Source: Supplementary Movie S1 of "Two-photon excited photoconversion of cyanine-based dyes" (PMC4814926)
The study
The authors illuminate cyanine-based organic dyes, in solution and inside cells, with a near-infrared femtosecond laser (810 nm, about 150 fs pulses, 80 MHz) on a home-built video-rate two-photon microscope, and measure how the dyes' fluorescence behaves during exposure.

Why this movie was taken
It follows the dye in living cells in real time, for comparison with measurements on dye alone. The cells are cultured RAW 264.7 cells (mouse macrophage line) stained with SYTO62, a cell-permeable nucleic acid dye; no genetic label is used. The same 810 nm beam both excites the fluorescence and acts on the dye. Red is emission at 560-705 nm and green is emission at 500-550 nm, presumably overlaid here, so yellow would mean signal in both; green detector gain was set higher than red. Single panel, 362 frames. The microscope can run at 30 frames per second, but the movie's frame interval, playback speed and laser power are not stated. No clock or scale bar is evident in the frames seen.

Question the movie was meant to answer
Does the red and green fluorescence of the stained cells change during laser exposure, and if so how, how fast, and similarly in every cell?

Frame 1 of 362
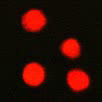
Four macrophages are loaded with SYTO62, a cyanine dye that crosses the plasma membrane and binds DNA and RNA. Dyes of this family are nearly dark when free, because the polymethine bridge between their two ring systems twists and sheds the absorbed energy as heat; binding to nucleic acid restrains that motion, and the dye fluoresces. Each cell accordingly stands out as a compact, bright body, while the medium between them stays dark. These bodies are probably mostly nuclei, which fill much of a rounded RAW 264.7 cell, but RNA-bound dye in the cytoplasm could contribute, and the signal looks too near saturation to show nucleoli or chromatin texture.

The conjugated bridge also sets the emission wavelength. Intense femtosecond pulses could destroy it, so that the cells simply dim, or shorten or modify it, so that emission shifts to shorter wavelengths. The two detection bands should help separate these outcomes.

At this point the dye appears essentially unconverted: all four cells emit strongly at 560–705 nm, with almost no visible 500–550 nm signal despite that detector's higher gain. The cells start out alike, although saturation could hide differences in dye loading or a small early loss.

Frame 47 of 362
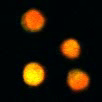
Laser exposure is probably converting SYTO62 inside the macrophages into a product that emits at shorter wavelengths, rather than only destroying it. All four cells gain 500–550 nm signal steadily from the first frames while their interiors still emit strongly at 560–705 nm. In other work, excited Cy5 can lose two carbons from its bridge and become a Cy3-like dye (PMC13022889); a similar shortening or oxidation could occur here, but two bands cannot identify the product. Photodamage autofluorescence could also contribute.

The cells start together but do not gain equally. In the lower-left cell the new signal climbs about 1.6 to 2.3 times as fast as in the others, with the middle-right cell next, perhaps through differences in dye load, focal depth or local beam intensity; a higher climb need not mean that a larger fraction of dye has converted. Saturation may hide red loss in the cell centres, but red clearly falls along one edge of the upper-left and lower-right cells. There, a dimmer, relatively greener margin appears, possibly cytoplasm with less dye beside the nucleus. The cells keep their outlines, and the new signal stays inside them.

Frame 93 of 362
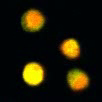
SYTO62 is now visibly being used up where the shorter-wavelength product appears, which strengthens the case for conversion. In the lower-right cell, the 560–705 nm signal falls steadily across the upper-left side while 500–550 nm emission persists and grows, so by frame 93 the two bands are about equally bright there. The upper-left cell's margin does the same and widens.

In both cells the off-centre core stays red-rich, as expected if the nucleus holds a larger pool of nucleic acid-bound dye and the surrounding cytoplasm runs out sooner. The margins lie on different sides of the two cells, which argues against one simple beam gradient, though the advancing boundary may partly be red dropping below saturation.

The middle-right cell brightens in the shorter band without such a red-poor margin; its product signal is instead weaker along its left and lower flank, which stays redder. The lower-left cell nears saturation in both bands. It has the most product signal but little visible red loss, so it may simply hold more dye.

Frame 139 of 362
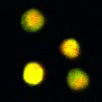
Photoconversion has now visibly reached the dye-rich cores of the upper-left and lower-right cells. Their 560–705 nm signal falls gradually, without a sudden step, while 500–550 nm emission there rises by about 13–17%, so the red-rich core shrinks and blends into its surroundings. In the margins, where red keeps falling, product emission gains only a few per cent, as expected where little dye is left to convert.

The cores now carry clearly more product signal than the margins, about 45% more in the upper-left cell and 30% more in the lower-right. This supports the larger-pool explanation, because more dye should yield more product; greater optical thickness could add to it. Pool size may not be the whole story: the margins nearly matched the cores in product at frame 47 and have since fallen behind, so the cores may also convert more slowly, perhaps because nucleic acid binding limits oxygen access. The persistent contrast suggests that dye and product mix slowly between compartments.

The middle-right cell gains product while keeping strong red, and the lower-left cell is now almost uniformly saturated, hiding further change. No cell visibly blebs or swells.

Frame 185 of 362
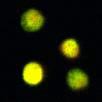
Product emission has stopped climbing in the three macrophages where it can be followed, although SYTO62 is still being lost. In the upper-left and lower-right cells, 560–705 nm emission falls gradually by about a quarter even in the dye-rich cores, leaving only a faint red-rich patch, while 500–550 nm emission levels off. The middle-right cell levels off over the same frames although it carries about a third more product signal, so the timing does not simply follow how much product a cell holds. New conversion is probably balanced there by bleaching of the product itself. Alternatively, much of the remaining dye may be destroyed without forming an emitter. If product is also bleaching, its brightness no longer counts the dye converted.

The middle-right cell's red now drops below saturation and falls by about a tenth, shifting it from red-rich to balanced. The lower-left cell's centre stays saturated, but red fades along its right rim and begins to drop out of saturation on its upper side, revealing loss that was probably under way earlier. The medium stays dark, but this says little about leakage because unbound dye hardly fluoresces. All four keep their rounded outlines.

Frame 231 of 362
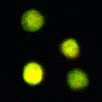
The two brighter macrophages now show the same red loss, so the four cells appear to follow one photochemical sequence that becomes visible at different times. In the middle-right cell, SYTO62 emission at 560–705 nm falls gradually across the whole body, by nearly a fifth, while 500–550 nm emission stays strong, turning balanced emission product-rich; its lower and left edges stay the reddest. The lower-left cell shows product-rich emission along its upper and left periphery while its centre remains saturated, which supports the hidden dye loss suspected earlier. Emission probably drops below saturation first where there is less dye in the optical path.

In the upper-left and lower-right cells, the red-rich patches have nearly blended away. Their red falls by about 18–20%, but shorter-band emission by only 4–5%, a first slight dimming. The product, if that is its source, therefore either outlasts SYTO62 under this beam or is still being partly replenished. The remaining red need not all be unconverted dye: a Cy3-like product could itself emit above 560 nm. Cell outlines remain intact, though this does not establish viability.

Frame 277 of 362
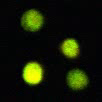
All four macrophages are still losing SYTO62 emission, but the loss is slowing where it began first. In the upper-left and lower-right cells, 560–705 nm emission falls by another 13–15%, against 18–20% over the preceding interval, leaving a faint central patch in the first and an almost even, product-rich body in the second. Their 500–550 nm emission now declines slowly too, by about 5–7%. Product bleaching has probably overtaken new conversion, although slow focal drift could contribute. Because the product signal shrinks much less than the red while little dye seems left to replace it, the product probably resists this beam better than SYTO62. The low, evenly spread red that remains could be the product's own long-wavelength tail or residual dye.

The middle-right cell keeps losing red gradually, by about 16%, with slight product dimming, and its red-rich edge narrows. In the lower-left cell, product-rich emission spreads inward from the upper side, shrinking the saturated centre; this fits a larger dye load running down later, though focal depth could contribute. All four cells keep their outlines, and the product signal stays confined within them.

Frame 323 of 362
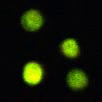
SYTO62 emission keeps declining in all four macrophages, and at similar fractional rates: red falls by about 10–12% in each. The cells that looked late are therefore not on a different course. In the lower-left cell, red emission drops out of saturation over more of the body, and the region bright in both bands contracts gradually toward its lower centre. The middle-right cell turns more product-rich, leaving only a trace of red along its edge.

In the upper-left and lower-right cells, 500–550 nm emission dims steadily by about 5–6%, and in the middle-right cell by about 4%, so the product is bleaching faster than it is replaced, unless focus is drifting. The product still fades more slowly than the red.

I would give less weight to focal depth for the lower-left cell: weaker excitation should make it dimmer as well as slower, yet it remains brightest in both bands. Heavier dye loading, with its early red loss hidden by saturation, fits better. That the cell apparently holding most dye also carries the most product signal favours a SYTO62-derived product over photodamage autofluorescence, without excluding some contribution. All four outlines persist.

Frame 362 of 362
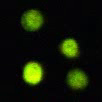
The lower-left macrophage, the last holdout, now joins the same course: its 560–705 nm emission drops gradually out of saturation through the centre, by about a tenth, leaving only a small, weak red-rich area low in the cell, while its 500–550 nm signal stays near the ceiling. The other three cells have not stopped changing. Their red falls by roughly another 9% and their product signal by about 5%, steadily rather than as flicker.

All four cells therefore end product-rich. In the three cells whose product signal is below saturation, the ratio of red to product emission has nearly levelled off at a similar value, although they differ in brightness. This fits residual red being largely the product's long-wavelength tail, with both bands now fading as product bleaches, though some unconverted SYTO62 could contribute.

Across the movie, the shared direction fits one photochemical process acting on unequal dye loads, with saturation exaggerating the delays. Dye-only controls and spectra would be needed to weigh autofluorescence and identify the product. Without a time base, the movie gives order and pace per frame but not rates in seconds.

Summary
SYTO62 enters the macrophages and fluoresces when nucleic acid restrains its polymethine bridge. At frame 1, all four cells emit strongly at 560–705 nm and almost nothing at 500–550 nm. During laser exposure, the shorter-band signal rises in all four cells from the first frames, most steeply in the lower-left cell. In the three cells where it stays below saturation, it reaches half its maximum by about frames 33–41 and levels off around frames 140–190. Long-wavelength emission falls first at the margins of the upper-left and lower-right cells (by frame 47), then in their cores (frames 93–185), visibly in the middle-right cell from about frame 150, and in the lower-left cell, saturated in both bands, from about frames 185–220.

This sequence fits photoconversion of SYTO62 into a shorter-wavelength emitter, probably through shortening or oxidation of its bridge, together with bleaching. The product outlasts SYTO62 but is not stable: after its plateau it dims slowly, ending about 14–22% below its maximum in those three cells. Frame numbers are the only time base.

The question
Yes, both bands change. Emission at 560–705 nm declines gradually; emission at 500–550 nm rises from almost nothing, plateaus, then dims slowly (frames 1, 93, 185, 277, 362). The direction is the same in all four cells. Product rises at a similar fractional pace in the three cells that can be measured, but final brightness and the onset of visible long-wavelength loss differ: lower-right and upper-left first, then middle-right, then lower-left. Between frames 277 and 323 every cell loses a similar fraction, 10–12%, so much of the apparent delay probably reflects dye load and saturation.

The movie answers clearly whether and how emission changes. It answers similarity only partly, because four cells are few and saturation hides early losses. It gives no rates in seconds, because frame interval and laser power are unstated. It cannot identify the product or exclude some photodamage autofluorescence, or some focal drift in the late dimming. The study's other movie shows patterns written by photoconverting SYTO62 in a cell-free adhesive and read in the shorter-wavelength channel, so cells are not required for such a product.

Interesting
First, the upper-left and lower-right cells lose SYTO62 emission at one margin before the core (frames 47–185), and the cores come to carry about 30–45% more product signal by frame 139. The margin could be cytoplasm with less dye; the cores may also convert more slowly, since their product rises for longer. Saturation may exaggerate the boundary, and cell thickness the contrast. Confidence is moderate for the pattern and low for the cause. Unsaturated imaging with a nuclear marker, RNase treatment and altered oxygen would test this.

Second, the cells that lose long-wavelength emission earliest show the least product signal, while the lower-left cell shows the most. The similar fractional rise of product favours unequal dye load, perhaps from DNA content or membrane integrity, over unequal reaction speed; different balances between conversion and destruction remain possible. Confidence is low with four cells. Calibrated dye loads, DNA content and a viability dye, across many cells, would separate these.

Third, product signal stays within the cell outlines while the medium remains dark, so the product may still bind nucleic acid. Confidence is low, since free product might be dark, and retained outlines do not show viability. Photobleaching recovery, nuclease digestion, emission spectra and post-exposure viability would test this.

